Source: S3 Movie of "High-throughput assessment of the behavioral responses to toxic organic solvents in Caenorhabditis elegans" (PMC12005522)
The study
The author soaks young adult C. elegans in buffer containing one of 30 organic solvents (alcohols, cellosolves, ethers, ketones, acetate esters), moves them to an agar plate, films them crawling, and uses tracking software to measure speed, immobility, body length and the amplitude of body bends.

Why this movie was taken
It is a representative recording for the posture measurements, showing nematodes after 15 min of soaking in buffer with 3% isopropanol. The strain is not stated in the caption; probably wild type (N2). Worms are filmed in transmitted light under a stereomicroscope with a USB camera, with no fluorescent marker; the dark bodies on the pale agar are the worms, which are about 1 mm long. One field of view, black borders at the sides, no clock or scale bar in the frames supplied. Recordings were made at 30 frames per second for about 1 min; playback speed is not stated. The first and last frames look like different groups of worms, so the file may join two recordings (perhaps an untreated control and the treated worms), but this is unsure.

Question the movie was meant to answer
How do the worms move and hold their bodies while crawling after isopropanol exposure?

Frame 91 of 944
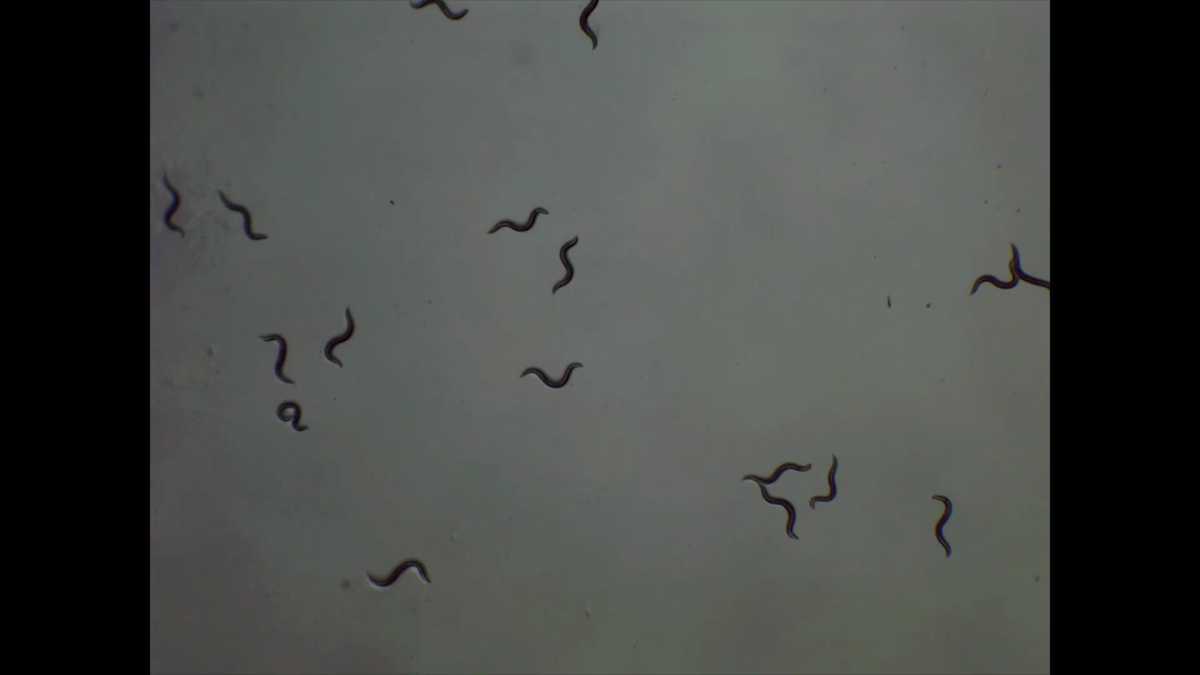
Each adult worm crawls by passing a bending wave along its body, usually from head to tail when moving forward. Four longitudinal bands of body-wall muscle do the bending, two dorsal and two ventral, working against a pressurised body and an elastic cuticle. In established work, cholinergic motor neurons contract one side while GABAergic neurons relax the opposite side, stretch feedback helps carry the bend along the body, and command interneurons select forward or backward travel. Isopropanol is a small amphiphilic alcohol that probably enters through cuticle and gut. Alcohols of this type alter membranes, ion channels and synaptic release, so the experiment asks whether the wave becomes slower, shallower or disordered, and whether body length changes.

A title card reading "Control" comes before these worms, so they are the untreated baseline. Nearly all hold smooth S- or W-shaped bends of alternating sides, so their muscles are holding patterned dorsal and ventral tone; in the isolated animals the ends lie only about 85% of a body length apart. One worm has curled into a loop, which could be a deep reorientation (omega) turn or a poorly moving animal; solvent cannot be the cause. Some touch neighbours, probably by chance. A single frame cannot show whether the waves are travelling.

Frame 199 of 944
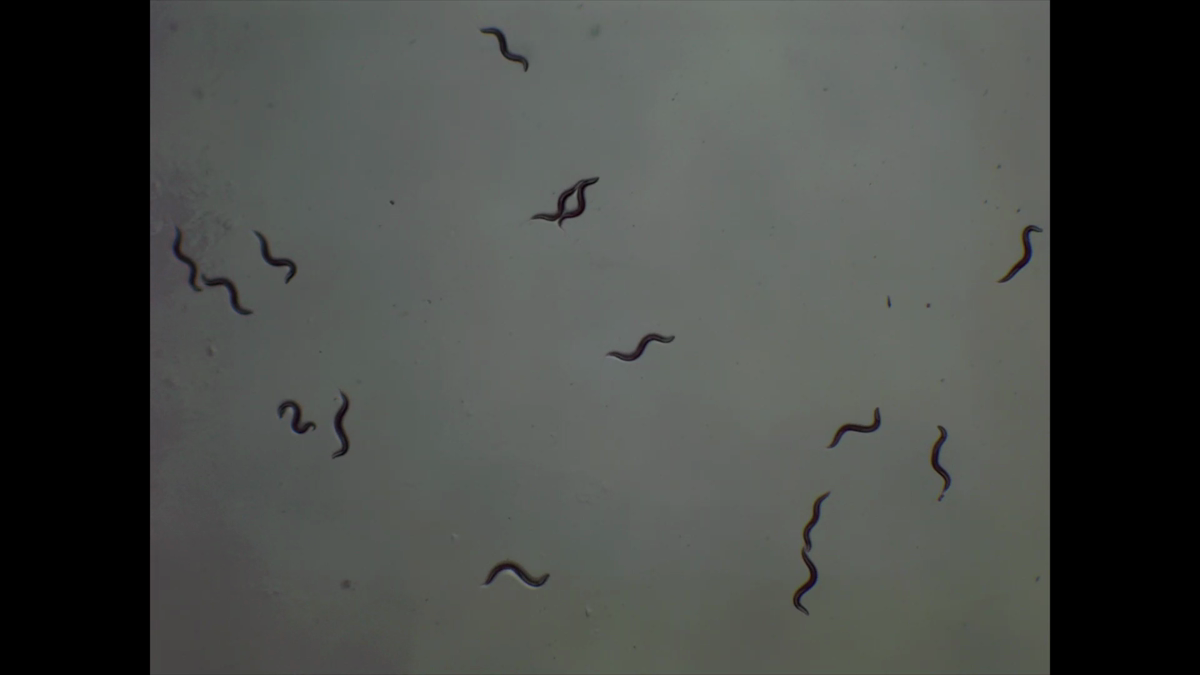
Most of these control worms have a working locomotor circuit: they convert alternating bends into forward travel, which settles the question left by the first frame. The lowest worm reverses its bend several times while advancing about 1.4 body lengths, and others glide along their own axes by roughly 0.7–1.2. Motor neurons and body-wall muscles must therefore be alternating in sequence along the body, with the agar resisting sideways slip. This is the travel an unexposed animal can produce on this plate.

The looped worm differs. It slowly opens into a hooked posture, its coiled end drawing back along the loop while its neighbours complete about two bending cycles. A normal omega turn now looks less likely; injury, weak coordination or natural variation are possible.

Two worms meet, cross and then lie along each other. Head touch often triggers reversal in *C. elegans*, but neither backs fully away here; contact probably slows them or steers them together.

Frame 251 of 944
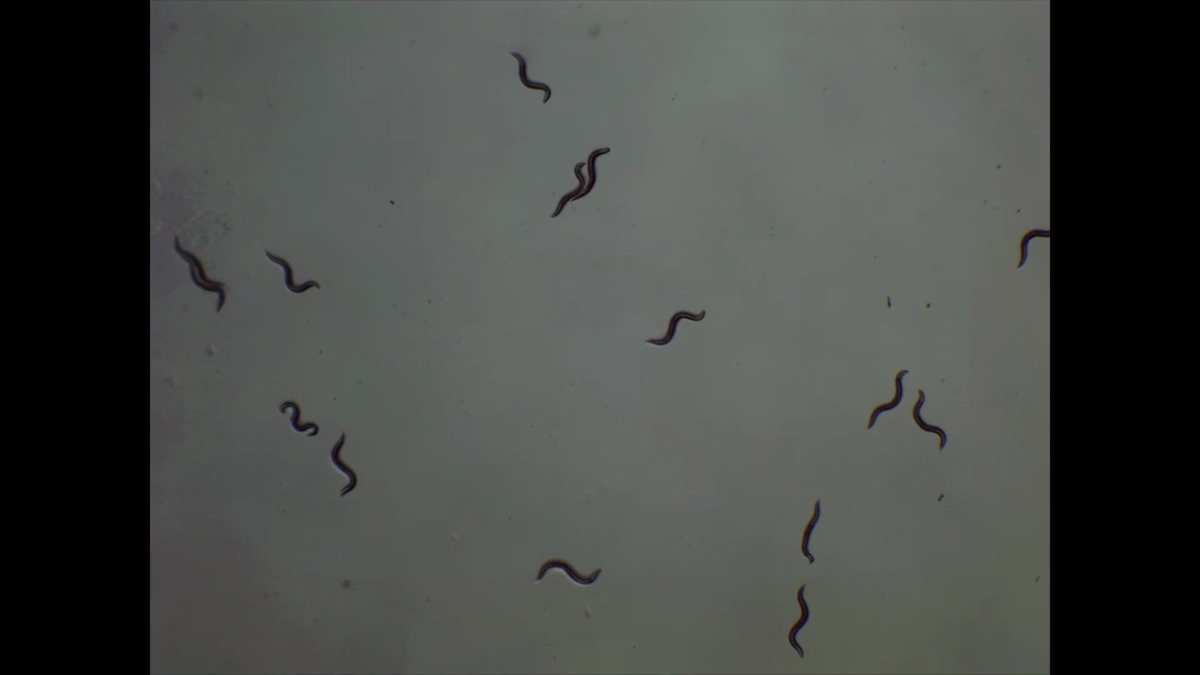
The circuit is now completing whole bending cycles. In the lowest worm, the pattern inverts midway and then returns to nearly its starting shape by about 50 frames, having moved the animal roughly two-thirds of a body length. At 30 frames per second in real time, that would be about 0.6 cycles per second, within the usual range for crawling on agar. In the central worm, the leading end swings over and back, and each bend passes toward the trailing end. This fits head motor circuits starting the wave and stretch feedback in the motor neurons carrying it backward.

Output varies between animals. Of two worms that met end to end, the lower crawls away while the upper barely advances with shallow, almost straight bends, probably a pause or weaker motor drive. The hooked worm barely changes place, but its bends are not frozen: its lower end curls into a new hook, and bends creep along its body several times more slowly than in its neighbours. Its rhythm is therefore slowed rather than absent, and a simple turn looks even less likely.

Worms in contact align and slide along each other, so touch has not stopped them.

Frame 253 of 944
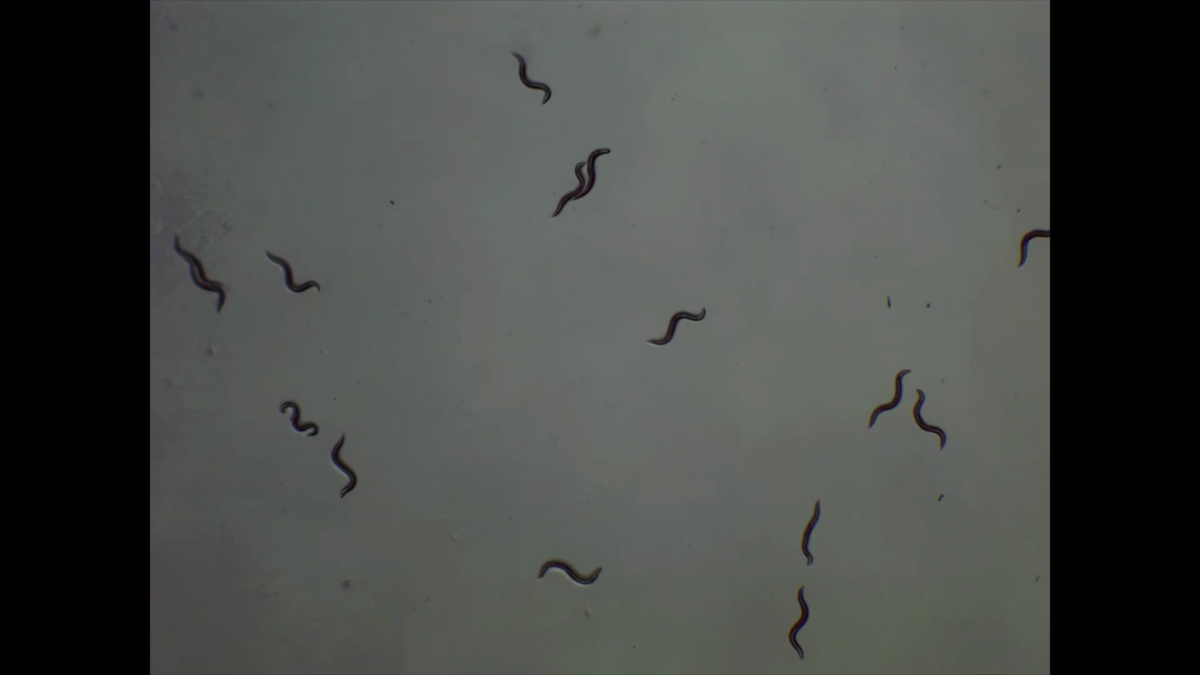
The worms' bending waves barely progress here, as expected: two frames are about 0.07 s in real time, roughly 4% of the bending cycle estimated earlier. The lowest worm keeps its arch and trough while edging forward by only a few percent of its length. That fits its earlier pace but is close to the limit of what can be measured. No worm visibly reverses, starts a turn or separates from a neighbour.

The near-stationary worm's posture is worth refining: "hooked" undersells it, because its body makes several tight, alternating bends with both ends curled. Its muscles are therefore probably still contracting on alternating sides, which argues against a limp body. Its failure to advance may reflect bends that are too deep and creep too slowly along the body. So short an interval cannot show why; as a control animal, it cannot owe this to isopropanol.

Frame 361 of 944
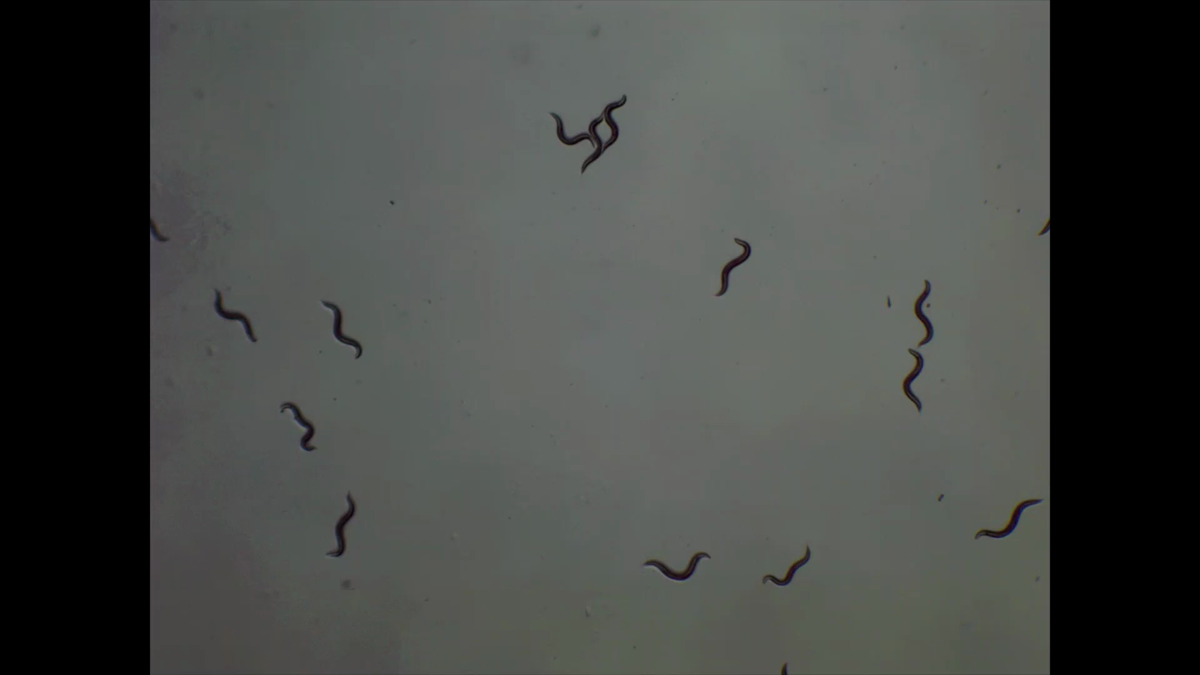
Contact between these worms does not lock them together: the circuit keeps producing travel on either side of it. The aligned pair at the left edge slides apart in opposite directions, one leaving the field, probably by crawling past each other, though one could be reversing. On the right, one worm crosses its neighbour's end and then leads it. Nearer the top, an aligned pair advances together while a third worm crawls into contact.

The lowest worm repeats its arch about every 48 frames and advances roughly 1.3 body lengths, supporting the earlier 0.6 cycles per second. It is the fastest animal here; others advance about 0.6–1.1. The central worm's leading end keeps swinging as its path turns, probably because head bending is biased to one side. The worm that barely advanced now travels with deeper bends, favouring a brief pause over lasting weakness.

The near-stationary worm partly uncurls: bends shift slowly toward its upper end and its lower end extends, while the upper end stays hooked in place. Its muscles are probably driving a very slow wave that yields only about a tenth of a body length of travel; the cause remains unknown.

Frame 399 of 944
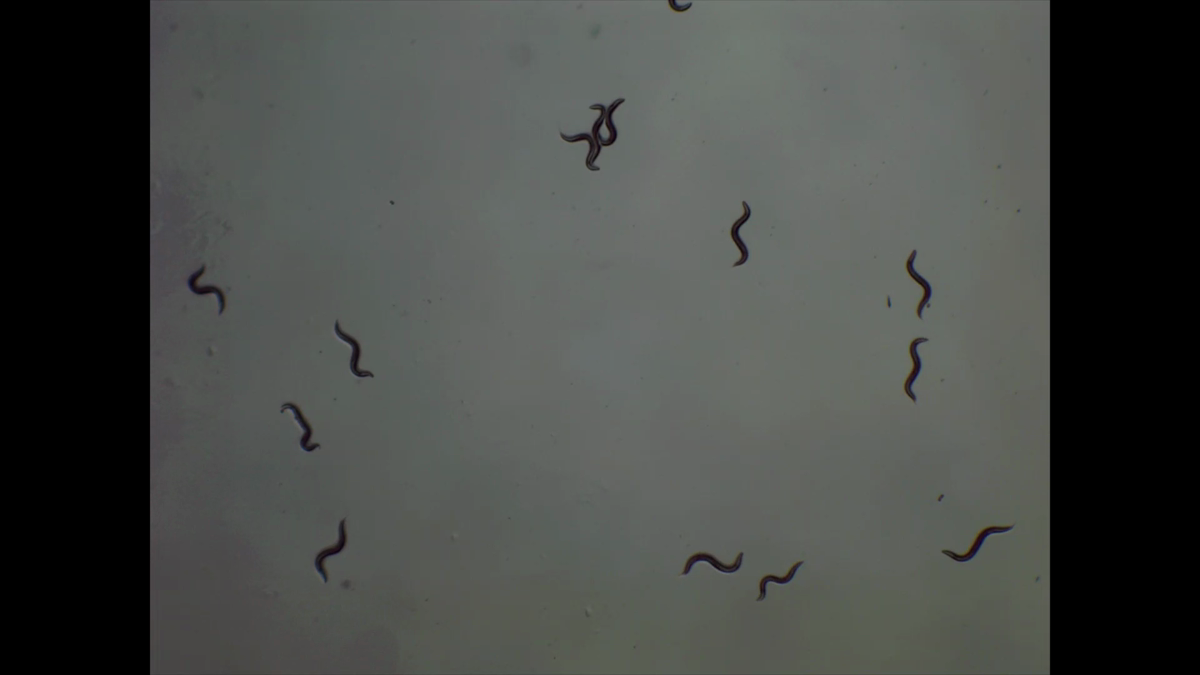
The worms' bending waves are gripping the agar with little slip. The central worm shows this best: one bend begins just behind its leading end and finishes near its tail, yet stays almost fixed on the surface while the animal slides through it by about 0.4 body length. In other work, crawling worms on agar slip very little because the shallow channel they make restricts sideways movement, so a muscle wave passed backward becomes thrust (PMC2430527).

A control worm near the left edge has just switched direction: it stopped travelling away from the edge and now backs toward it by almost half a body length, its wave running the opposite way and its bends deepening into a sharp V. Command interneurons have probably switched from forward to backward drive, so reversal belongs to the untreated repertoire.

Drive still differs between animals. In the pair at the right, the leader pulls ahead by over 0.4 body length while its follower advances less than a fifth, though its front end swings fully across. The follower's wave is slowed rather than stopped, perhaps after touching its neighbour. The three worms in contact near the top make little headway, and the near-stationary worm hardly changes.

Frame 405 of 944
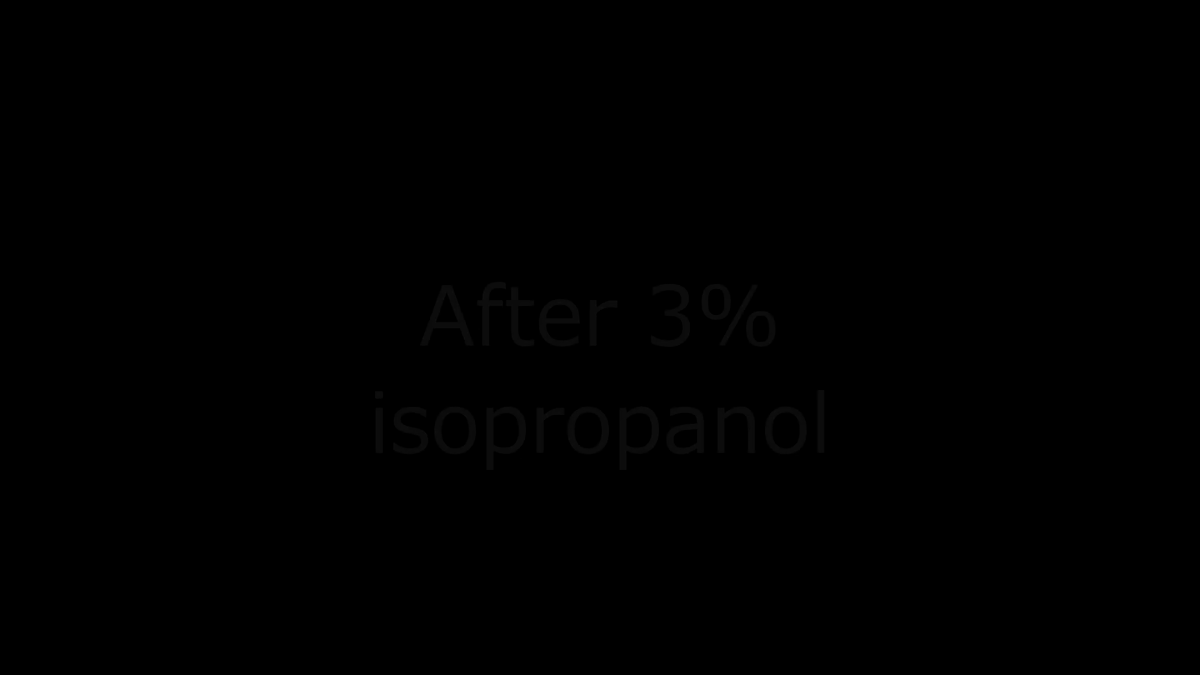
No worm is in view: a title reading "After 3% isopropanol" fades in, so the movie joins a recording labelled as control to one of exposed animals. The crawling seen so far is the baseline for judging the solvent. In that baseline, motor neurons and body-wall muscle send alternating bends along the body with little slip. A typical isolated crawler makes one bend cycle in about 55 frames (0.55 cycles per second if playback is real time), advances about 0.45 body length per cycle, and keeps its ends about 87% of its centreline length apart; brief slowing is common and one worm reversed. The near-stationary, tightly bent worm belongs to this untreated group, so solvent cannot explain it; injury, handling or natural variation remain.

The treated worms can now be compared for wave rhythm, bend depth, travel and body length. If isopropanol depresses synapses or muscle excitability, waves should slow, flatten or stall. This is a prediction, and without evidence that the same individuals return, the comparison is between groups.

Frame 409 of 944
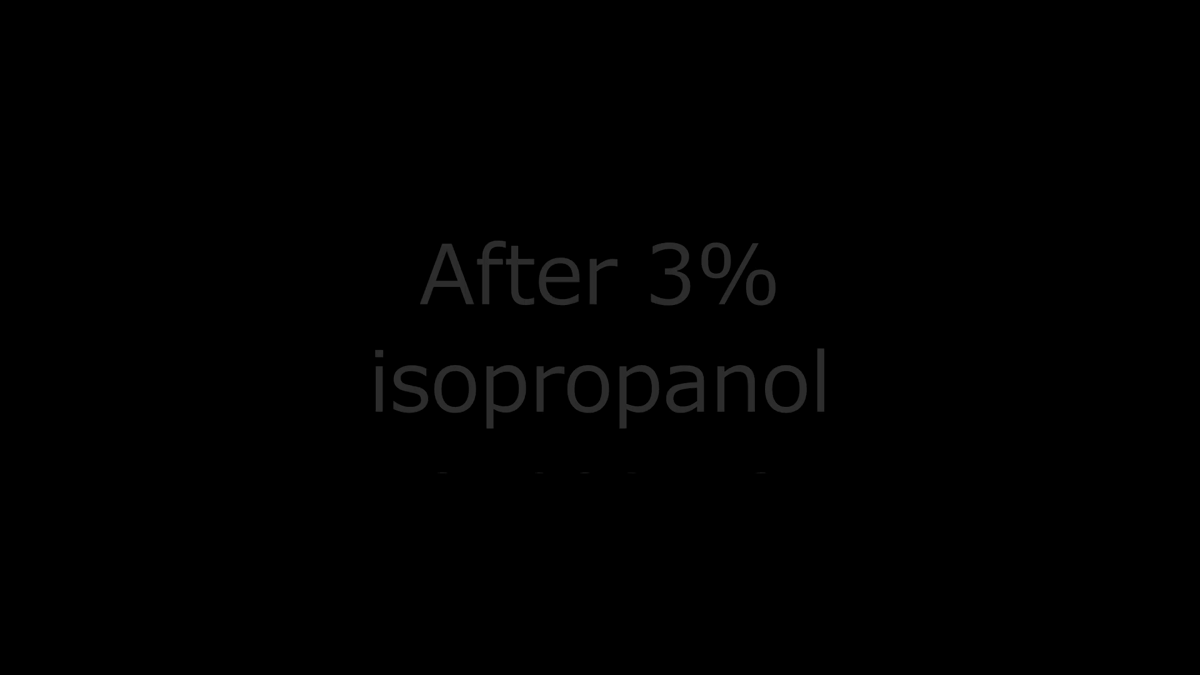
No worms are in view, so these frames add no evidence about locomotion. The title is still appearing and a further line is just starting, so the earlier note quoted only part of it; the rest may state the exposure conditions.

One point matters for the worms to come: according to the study design, they are filmed on agar after leaving the solvent. Isopropanol is small and volatile, so it probably begins to leave their tissues once the soak ends. Their crawling would then reflect both any remaining depression of nerve and muscle and any early recovery.

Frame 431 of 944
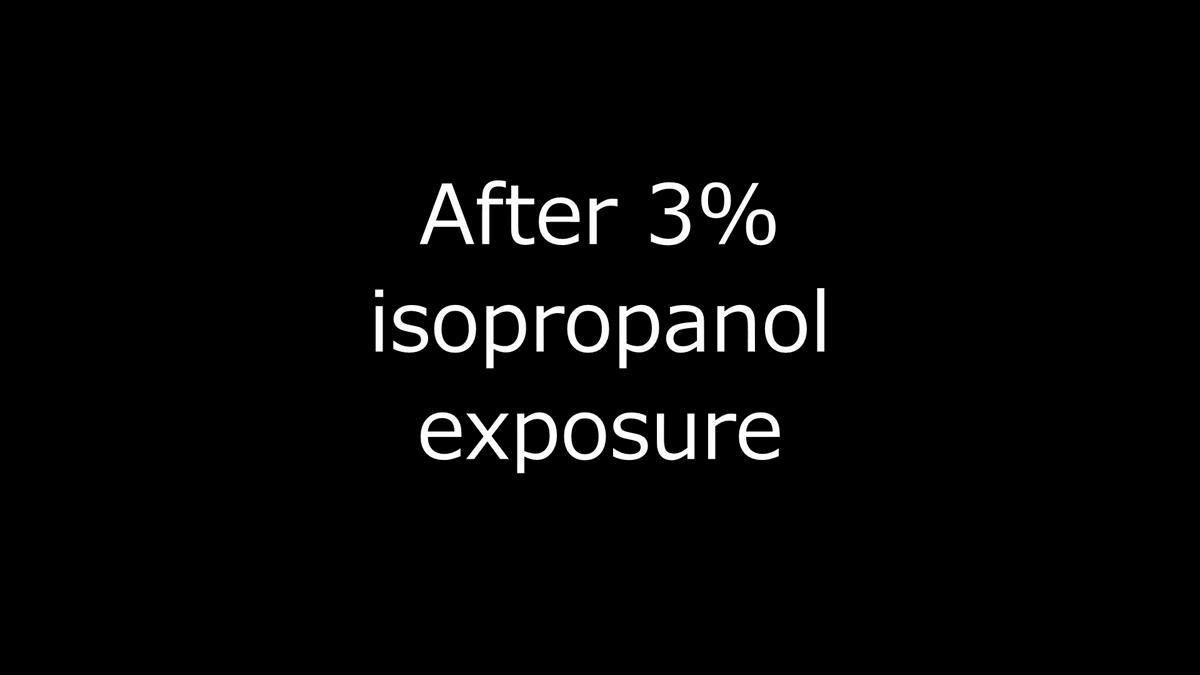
No worms are in view, so locomotion cannot be judged over this interval. The completed title reads "After 3% isopropanol exposure". It confirms that the coming animals are the treated group but, contrary to my earlier suggestion, gives no soak time or delay before filming; the 15 min comes from the study description.

The dose itself is informative: if 3% is by volume, the buffer held roughly 0.4 M isopropanol. In other work, 10 min on 300 mM ethanol slows *C. elegans* and flattens its bends, although only about 25 mM was estimated inside the worms (PMC11478065). Part of that effect comes from opening the SLO-1 potassium channel in neurons (PMC4158801), which should limit transmitter release. Isopropanol may act similarly, but that is a guess, and the concentration reached inside these worms is unknown. Weaker motor neuron output should give slower or shallower bends, whereas weakened inhibition between opposing muscles could give deeper or poorly coordinated ones.

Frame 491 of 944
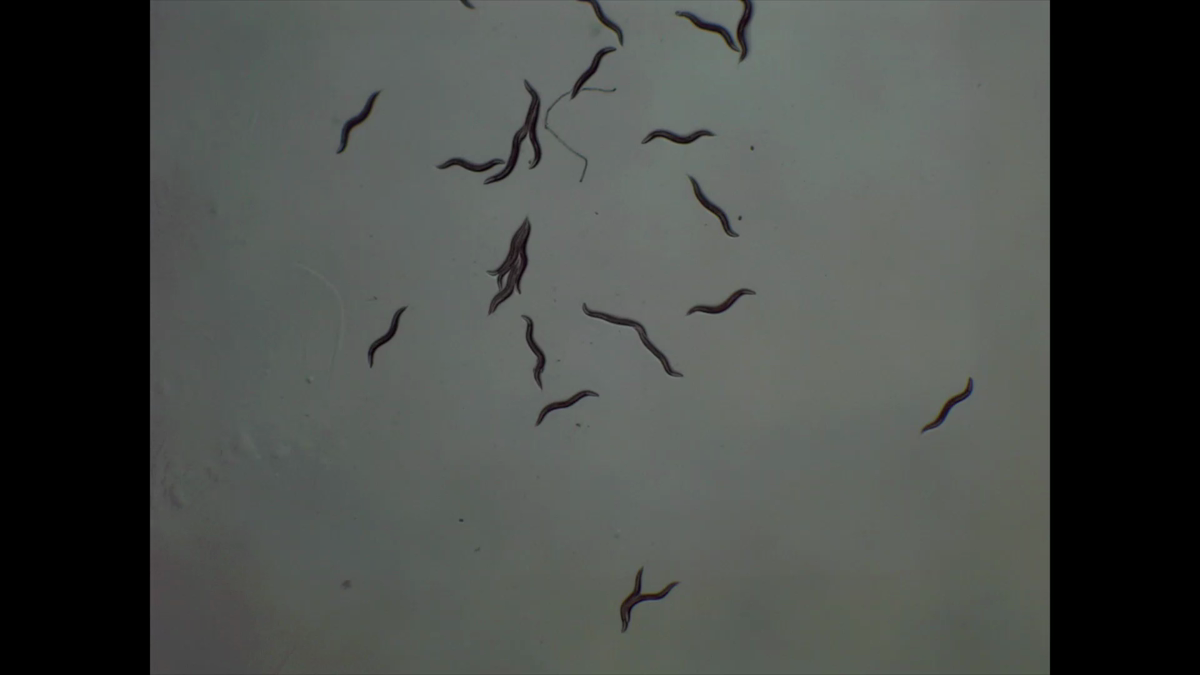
The treated worms still hold patterned muscle tone, but most carry only shallow bends. Nearly every isolated animal is a gentle S, its ends about 95% of its centreline length apart against about 85% in the controls, and none shows their deep W-shapes or tight curl. Bend amplitude is roughly half to two-thirds of the control value. Dorsal and ventral muscles must still differ in tension along the body, so this is neither flaccid collapse nor uniform rigidity. Probably isopropanol has weakened motor neuron output or muscle excitability so that bends form with less amplitude, which fits the flattening predicted earlier and argues against deeper, disinhibited bends. Stalled waves could leave the same posture, and one frame cannot show whether these bends travel.

Measured along the centreline, the isolated worms are no shorter than the controls, which argues against shortening by raised muscle tone. Several worms lie side by side in bundles, and the unusually long central body is probably two worms overlapping end to end. Water around colliding worms can hold them together by surface tension (PMC6379388), so transfer fluid could have drawn these together, and weakly moving animals would separate slowly.

